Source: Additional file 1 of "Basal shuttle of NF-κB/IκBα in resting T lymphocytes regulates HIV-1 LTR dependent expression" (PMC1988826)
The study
The authors use CD4+ T lymphocytes purified from healthy human blood and not activated (resting) to examine where the transcription factor NF-κB and its inhibitor IκBα are located in the cell, and how this relates to HIV-1 promoter activity and virus production.

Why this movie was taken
It follows the distribution of IκBα over time in one living cell; stills from it make up Figure 3. The single panel shows one resting CD4+ T lymphocyte transiently transfected with EYFP-IκBα (IκBα fused to yellow fluorescent protein, displayed in green) and attached to a fibronectin-coated surface. It was filmed by time-lapse confocal microscopy before and after adding leptomycin B (LMB), an inhibitor of protein export from the nucleus. Images are described as taken every minute after LMB, up to 30 minutes. The file has 67 frames, so the time per frame is unsure, as is the frame at which LMB was added. No clock or scale bar is visible in the first and last frames.

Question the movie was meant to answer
Does the distribution of EYFP-IκBα within the cell change after LMB is added, and if so, how and how fast?

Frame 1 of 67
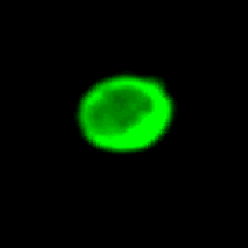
A resting CD4+ T lymphocyte is holding most of its EYFP-IκBα in the cytoplasm, which surrounds a large nucleus as a thin shell and thickens into a pocket on one side. The nucleus is clearly dimmer but not empty, so some IκBα is probably inside it, although out-of-focus cytoplasm above and below could add to that signal. The cytoplasmic signal looks saturated, so the true difference between the compartments is probably larger than it appears.

In other cells, IκBα binds NF-κB dimers such as p50/p65, masks p65's nuclear localization signal and blocks DNA binding. This restrains NF-κB target promoters, including the HIV-1 LTR. IκBα also shuttles: it can enter the nucleus, and its export signals allow the receptor CRM1 to carry it, with any bound NF-κB, back out. A mainly cytoplasmic pool could therefore mean either that IκBα is anchored there or that it cycles constantly, with export outpacing import. One still image cannot separate these.

LMB can, because it covalently inactivates CRM1. If IκBα cycles, blocking export should let it build up in the nucleus at a pace reflecting import; if it is anchored, little should change. This frame presumably shows the state before LMB, though its addition is not marked.

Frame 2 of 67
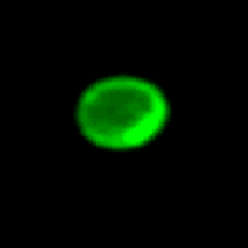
The T cell still keeps IκBα mostly in the cytoplasm, with no sign of net movement into the nucleus. EYFP-IκBα dims in both compartments at once: the cytoplasmic shell weakens and the nucleus darkens too. A shift between compartments would brighten one as the other faded, so this is more likely bleaching, a small focus change or a changed detection setting than transport. IκBα degradation could also lower the total, but such a large drop in one frame, with no activating stimulus described, makes that a poor explanation.

With less saturation, the cytoplasmic pool looks uneven, strongest in the one-sided pocket and weaker in the thin shell. The pocket probably just holds more cytoplasm, since the shell is thin enough for blur to dilute its signal; it need not mean that IκBα is anchored there. Because overall brightness varies, the nucleus-to-cytoplasm contrast is the safer guide to any later LMB response.

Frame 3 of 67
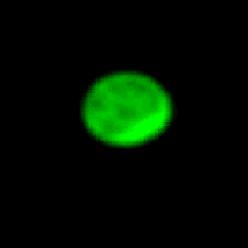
The T cell now appears to hold much more IκBα in its nucleus, as expected if LMB has blocked CRM1 while import continues. EYFP-IκBα rises sharply across the nuclear area until it roughly matches the thin cytoplasmic shell, so the dark nucleus is no longer distinct, while the one-sided pocket stays brightest. Unlike the earlier dimming, this changes the contrast between compartments, so an overall brightness shift alone cannot explain it. The darker patches within the nuclear area may be nucleoli or dense chromatin that exclude the protein.

If this is import, part of the pool was cycling rather than anchored. But the shell does not dim, although filling so large a nucleus should draw down the cytoplasm; saturation may hide a loss from the pocket. The cell has also shifted slightly, so a focal plane catching cytoplasm above or below the nucleus could contribute. Persistence would favour import, but its speed is unknown because LMB addition may have left a gap between frames.

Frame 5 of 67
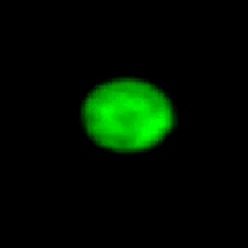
IκBα seems to be still building up in the T cell's nucleus, as expected if CRM1 is blocked and import goes on unopposed. EYFP-IκBα in the central region brightens in steps until it exceeds most of the surrounding rim and approaches the pocket. Because the rise persists and grows while parts of the rim fade, redistribution from a cycling pool now looks more likely, easing my earlier concern that the shell had not dimmed.

The central dark patch stays in place as its surroundings brighten, so it is probably a nucleolus or dense chromatin holding little IκBα.

The cytoplasmic pocket shrinks from a long crescent to a compact patch. Its lost end goes abruptly, so cell reshaping or a focus change probably contributes alongside depletion. The dim rim is also broader than the original thin shell, so the bright centre may not be the whole nucleus, and overlying cytoplasm could still add signal.

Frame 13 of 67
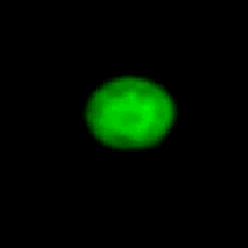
The T cell's IκBα distribution has now reversed: the centre, probably the nucleus, outshines the cytoplasm on every side. Most of this change is cytoplasmic loss. Until the last step the EYFP-IκBα pocket stays about a quarter to a third brighter than the rim average, so it is losing IκBα about as fast as the rest of the cytoplasm. That fits a thicker part of one mobile pool, drained by import while CRM1 is blocked, better than an anchored store. In the last frame the pocket almost evens out with the rim, which a change of slice could exaggerate.

The centre rises slightly at first and then dims a little, so the lost cytoplasmic signal does not simply reappear there. Bleaching could hide continued import by lowering both compartments, and some IκBα may be degraded. The stronger evidence is the rising centre-to-rim contrast, which uniform bleaching would not produce.

Partway through, the cell draws out a faint, thin point beside a flattened edge for a single frame, then rounds up. This is probably a membrane tether or a short protrusion, which a loosely attached T cell could form.

The central dim patch persists, supporting a stable structure such as a nucleolus that holds less IκBα. The rim remains broad, so the nuclear boundary is still uncertain.

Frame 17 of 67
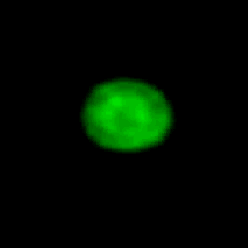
The T cell's IκBα seems to have reached a slow phase: the central region, probably the nucleus, stays brighter than most of the cytoplasm, but the contrast no longer grows. EYFP-IκBα dims by about a tenth in the centre while the rim average hardly changes. Import may have slowed as the cytoplasmic supply fell, or slow bleaching may hide what continues.

A brighter patch regathers in the cytoplasm where the pocket was and comes close to the central level, so a cytoplasmic pool clearly remains there: some IκBα may be retained, newly made, or still awaiting import. Renewed export is unlikely, since the patch returns at the old, thicker site rather than all round the rim.

In the last step the whole cell pivots by about a twelfth of a turn. The rim patch, the bright nuclear areas and the dim flank all swing the same way together, which transport would not do. One frame earlier the cell puts out a small faint bud that is gone as it turns. A tether or protrusion on a weakly attached cell could be linked to the pivot, but the timing alone does not show it.

The central dim patch persists through the turn, consistent with a nucleolus.

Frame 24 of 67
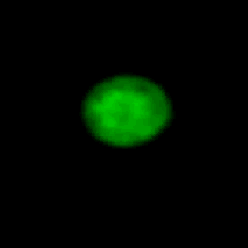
The T cell keeps IκBα enriched in its centre, probably the nucleus, in what looks like a near-plateau. EYFP-IκBα dims slowly in both centre and rim, which fits gradual bleaching, though some IκBα loss is possible. The contrast between them stays about the same, so there is little sign of further net import.

Meanwhile the cell rocks in place: its nuclear pattern and rim swing together by roughly 10 to 15 degrees one way and back, ending close to where they began. Much of the apparent rearrangement of bright areas is therefore the same pattern seen at changing angles. The cytoplasmic patch stays brighter than the rest of the rim, moves with the rocking and fades unevenly; slices shifting through thicker and thinner cytoplasm would explain this better than renewed export.

A small dim area begins to stand out in the opposite cytoplasmic flank, perhaps thin cytoplasm or an organelle that excludes IκBα. The cell outline briefly shows a blunt corner and otherwise stays rounded, with no sign of collapse. The central dim patch persists, again consistent with a nucleolus.

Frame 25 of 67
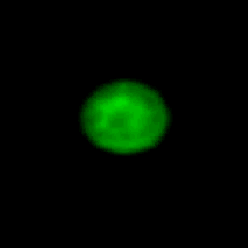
The T cell keeps IκBα enriched in its centre, so the near-plateau holds; what changes between these consecutive frames is mainly the cell's orientation. The whole cell shifts and pivots by about 20 degrees, carrying its nuclear pattern and its brighter stretch of cytoplasm the same way. EYFP-IκBα now forms a brighter arch around a larger, darker central patch, while the rim on the arch's open side brightens into a band. Turning does not explain the changed contrast of the arch and patch, so a small tilt or refocusing probably adds to it. Import or renewed export would not be expected to swing centre and rim together in one step.

The central patch stays within the enriched region, and its clearer outline would fit a nucleolus lying closer to the focal plane. A local loss of IκBα there is less likely but cannot be excluded from one frame. The brighter band is probably the same thick cytoplasm turned to a new position, so some IκBα remains there. The change therefore says little about whether import is continuing.

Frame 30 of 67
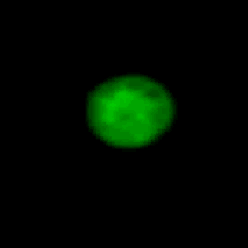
The T cell keeps IκBα enriched in its centre, probably the nucleus, and this interval adds little sign of further net import. The EYFP-IκBα arch dims slightly, and its bright areas shift from frame to frame as the cell rocks by about 10 degrees. The cytoplasmic band loses its sharp edge and fades unevenly, but a modest change while the cell drifts could come from refocusing and bleaching as easily as from import.

The large central dark patch shrinks and becomes shallower, although its contrast fluctuates on the way. That weakens the idea of a local IκBα loss and favours a nucleolus-like structure seen at slightly different depths.

The dim area in one cytoplasmic flank is again a distinct spot by the end, but its contrast comes and goes rather than deepening steadily. Nuclear import should drain soluble cytoplasmic protein more evenly and without such reversals, so this is probably a vesicle or other organelle that excludes IκBα, or locally thin cytoplasm, moving through the focal plane.

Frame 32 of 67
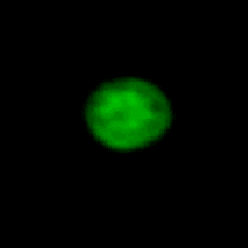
The T cell pivots again, carrying nucleus and cytoplasm together, while its IκBα stays enriched in the centre with no clear sign of further transport. The EYFP-IκBα arch, the small bright spot beside the central dark patch, the patch itself and the dark spot in the cytoplasmic flank all swing the same way around the cell by roughly a twelfth of a turn, in two similar steps. Import or export would change levels, not move these landmarks together. Resting T cells usually hold fibronectin weakly because their integrins are largely inactive, so the cell could be pivoting on a loose attachment, though active cytoskeletal movement is possible.

The flank spot keeps its place relative to the nuclear pattern, which supports a real organelle or thin region that holds little IκBα. Some bright nuclear areas also keep their arrangement as they turn, so they may be lasting regions accessible to IκBα.

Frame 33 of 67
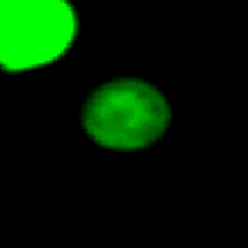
The watched T cell keeps its IκBα enriched in the centre, with no clear new transport. Its total EYFP-IκBα signal hardly changes. The arch holds its brightness, while the central region on the arch's open side dims, which a slight tilt or focus change would explain better than bleaching. The arch, central dark patch and flank spot stay nearly in place, so the turning has slowed or paused.

A second, far brighter body, probably another transfected cell, has entered the field within one frame, leaving a dark gap between the two cells. Resting T cells attach weakly to fibronectin, so it probably drifted in after detaching, although rapid crawling cannot be excluded. The watched cell does not brighten, so a detector change cannot explain the newcomer's intensity. It may carry much more EYFP-IκBα, as transient transfection gives uneven expression, or be a dying, autofluorescent cell. The part in view alone covers about as much area as the whole watched cell, so it may also be a larger cell or a clump, although saturation can enlarge its outline. Its signal is saturated almost throughout, hiding any nucleus, so it says nothing about the LMB response.

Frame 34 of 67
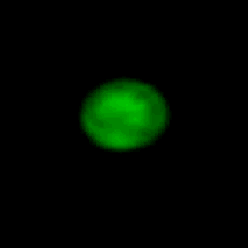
The watched T cell keeps IκBα enriched in its centre, probably the nucleus, and what changes is again more likely the slice being imaged than transport. The EYFP-IκBα arch stays bright but flattens and broadens, the central dark patch largely blends into its surroundings, and the band in the rim opposite the arch gathers into a compact brighter patch. Renewed export should lower the centre while raising the rim widely, so a small tilt or refocusing fits better. The flank spot also merges into a broader dim area, which weakens the idea of a discrete organelle and leaves locally thin cytoplasm as plausible.

The very bright second body has left completely within one frame, with no visible residue. Such a brief visit favours a loose cell or debris carried by fluid over crawling. The watched cell moves only slightly, so it is evidently better attached, although flow or a passing contact may have tilted it.

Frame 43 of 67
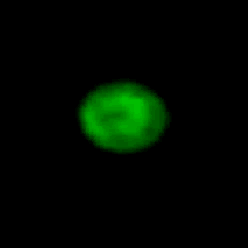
The T cell keeps IκBα enriched in its centre, probably the nucleus, with no clear further transport, while it rocks in place. The EYFP-IκBα arch, the brighter rim patch and the dim flank spot first turn slightly one way, drift back, then swing further in the original direction by roughly an eighth of a turn in the last two steps. Their shared motion suggests that the whole cell is turning. The rim patch therefore probably marks a lasting thicker part of the cytoplasm rather than newly exported IκBα.

Just before the largest swing, the cell briefly draws out a faint point, with a flattened edge beside it, then rounds up again. The same kind of single-frame point or bud appeared earlier, once just before a similar pivot. This could be a membrane tether tugged by flow or contact, or a short-lived protrusion. The repeated timing makes a link with the turning plausible but does not prove it.

The flank spot separates again and travels with the other landmarks, so my last note discounted a real IκBα-poor structure too readily. The central dark patch also returns, which fits a nucleolus-like region seen at changing tilt.

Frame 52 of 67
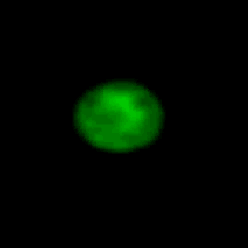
The T cell keeps its IκBα nuclear-enriched while it continues to rock, with no convincing new transport. EYFP-IκBα stays high in the arch, but the cytoplasmic patch opposite shifts along the rim, spreads out, briefly regathers, then fades to weak spots. Because it returns partway through, tilt or focus probably explains much of this. Bleaching alone would not spare the arch, so slow import could contribute, but the patch is too unsteady to show it. Renewed export is unlikely, since the arch does not dim as the rim brightens.

The central dark patch comes and goes in contrast and shape, still consistent with a nucleolus-like region crossing the focal plane.

"Enriched in its centre" now looks too simple: the strong signal is one-sided, and the rest of the central area barely exceeds the rim. The nucleus may lie off-centre or tilted in this slice, or IκBα may be uneven within it; without a DNA marker, these cannot be separated.

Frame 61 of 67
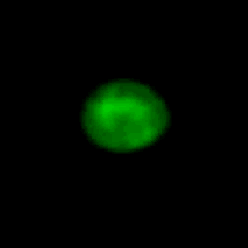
The T cell keeps its IκBα enriched in the arch-shaped region, probably part of the nucleus, and turns again without clear net transport. The EYFP-IκBα arch first swings briefly one way, returns, then swings further in the opposite direction, ending about a sixth of a turn from where it began. The cytoplasmic patch opposite travels around the rim in the same sense and by about the same angle, which again fits nucleus and cytoplasm turning together as a whole cell pivots on a loose attachment.

The patch also regathers into a distinct spot, so its fading in my last note was mainly a change of slice rather than slow import. Some IκBα evidently remains in the cytoplasm, while the arch still exceeds nearly all of the rim. That lasting contrast fits continued CRM1 block, with import and residual loss or retention roughly balanced.

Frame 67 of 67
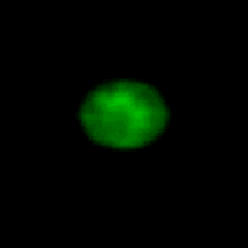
The T cell ends the movie with IκBα still enriched in the arch-shaped, probably nuclear region, while it rocks without clear net transport. The EYFP-IκBα arch turns a little, swings back, then turns the first way again, by about a twelfth of a turn in the last step. The cytoplasmic patch opposite moves the same way by a similar angle and dims, so this turn fits a whole cell pivoting and tilting.

Shortly before that swing, the cell once more draws out a faint point beside a flattened edge, then rounds up. Such points have now recurred at different places on the outline, which favours an intermittent tether or protrusion over a single chance contact, though it need not cause the turn.

Overall, IκBα goes from mainly cytoplasmic to nuclear-enriched within the early frames, then holds, as expected if it normally cycles and LMB blocks its CRM1-dependent exit. Some remains cytoplasmic, and the uncertain frame interval prevents a rate in minutes.

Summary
In other cells, IκBα masks the nuclear localization signal of NF-κB's RelA subunit, and newly made IκBα enters the nucleus and leads NF-κB out by binding the exportin (PMC5106790). In this resting T cell, EYFP-IκBα starts mainly cytoplasmic, in a thin shell and one-sided pocket around a dim nucleus (frames 1–2). Signal in the nuclear area rises by about 60% between frames 2 and 3 and has doubled by frame 6. By frame 13 the cytoplasm has dimmed and the centre, probably the nucleus, outshines it on every side. This fits continued import after LMB blocks CRM1.

From about frame 17 to frame 67 the enrichment persists without clear further transport. Total signal falls by about 40% between frames 5 and 34, hardly at all by frame 54, then by about 14% more. Bleaching probably contributes, but the uneven pace leaves room for IκBα loss and focus changes. Some cytoplasmic signal remains. Many later pattern changes reflect the whole cell turning, beginning clearly between frames 16 and 17, with tilt and focus changes added; the cell stays mostly rounded without collapsing. A very bright second body appears only in frame 33. Frames cannot be converted reliably to minutes.

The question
Partly answered. The distribution clearly changes: the ratio of central to rim signal goes from about 0.6 in frame 2 to 1.0 in frame 3, 1.3 in frame 5 and 1.5 in frame 13, then stays near 1.3–1.5. Uniform bleaching cannot reverse the contrast. Most of the shift therefore occurs within three or four frames, with smaller cytoplasmic loss over the next several.

The speed in minutes is not established. LMB addition is unmarked, a gap may separate frames 2 and 3, and 67 frames, none of them repeats of the one before, do not match one per minute for 30 minutes. Attribution to LMB rests on the background, since the movie shows no untreated cell. Saturation early on, focus changes and the lack of a DNA marker also blur the size of the nuclear gain.

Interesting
1. Some cytoplasmic signal persists through the long plateau (frames 17–67), often in a patch about a quarter to a third brighter than the rim average. The patch reappears at the old pocket site by frame 16 and turns with the cell, so it is probably the same thick cytoplasm. IκBα there may be retained, newly made, or leaving the nucleus by a residual route; out-of-focus nuclear signal could also contribute. Persistence is fairly certain, its cause is not. Photobleaching the cytoplasm or nucleus, with a translation inhibitor and free EYFP as controls, could separate these.

2. Nuclear-area IκBα looks uneven, with a recurring dark patch and later a bright arch (clear in frames 36 and 61). The patch may be a nucleolus; the arch may be accessible nucleoplasm or just an off-centre slice. Confidence is moderate for the patch, low for the arch. Three-dimensional imaging with DNA and nucleolar markers would test this.

3. The cell pivots by about a third of a turn one way by frame 43, then roughly a quarter back by frame 61, with much rocking. It also draws out a faint point at least four times (frames 9, 16, 41 and 65); those in frames 16 and 41 come just before pivots of about 30 degrees. Turning is fairly certain; loose attachment, flow, tethers or active motility could cause it. Membrane labelling, controlled flow, integrin blockade and actin inhibition could distinguish them.

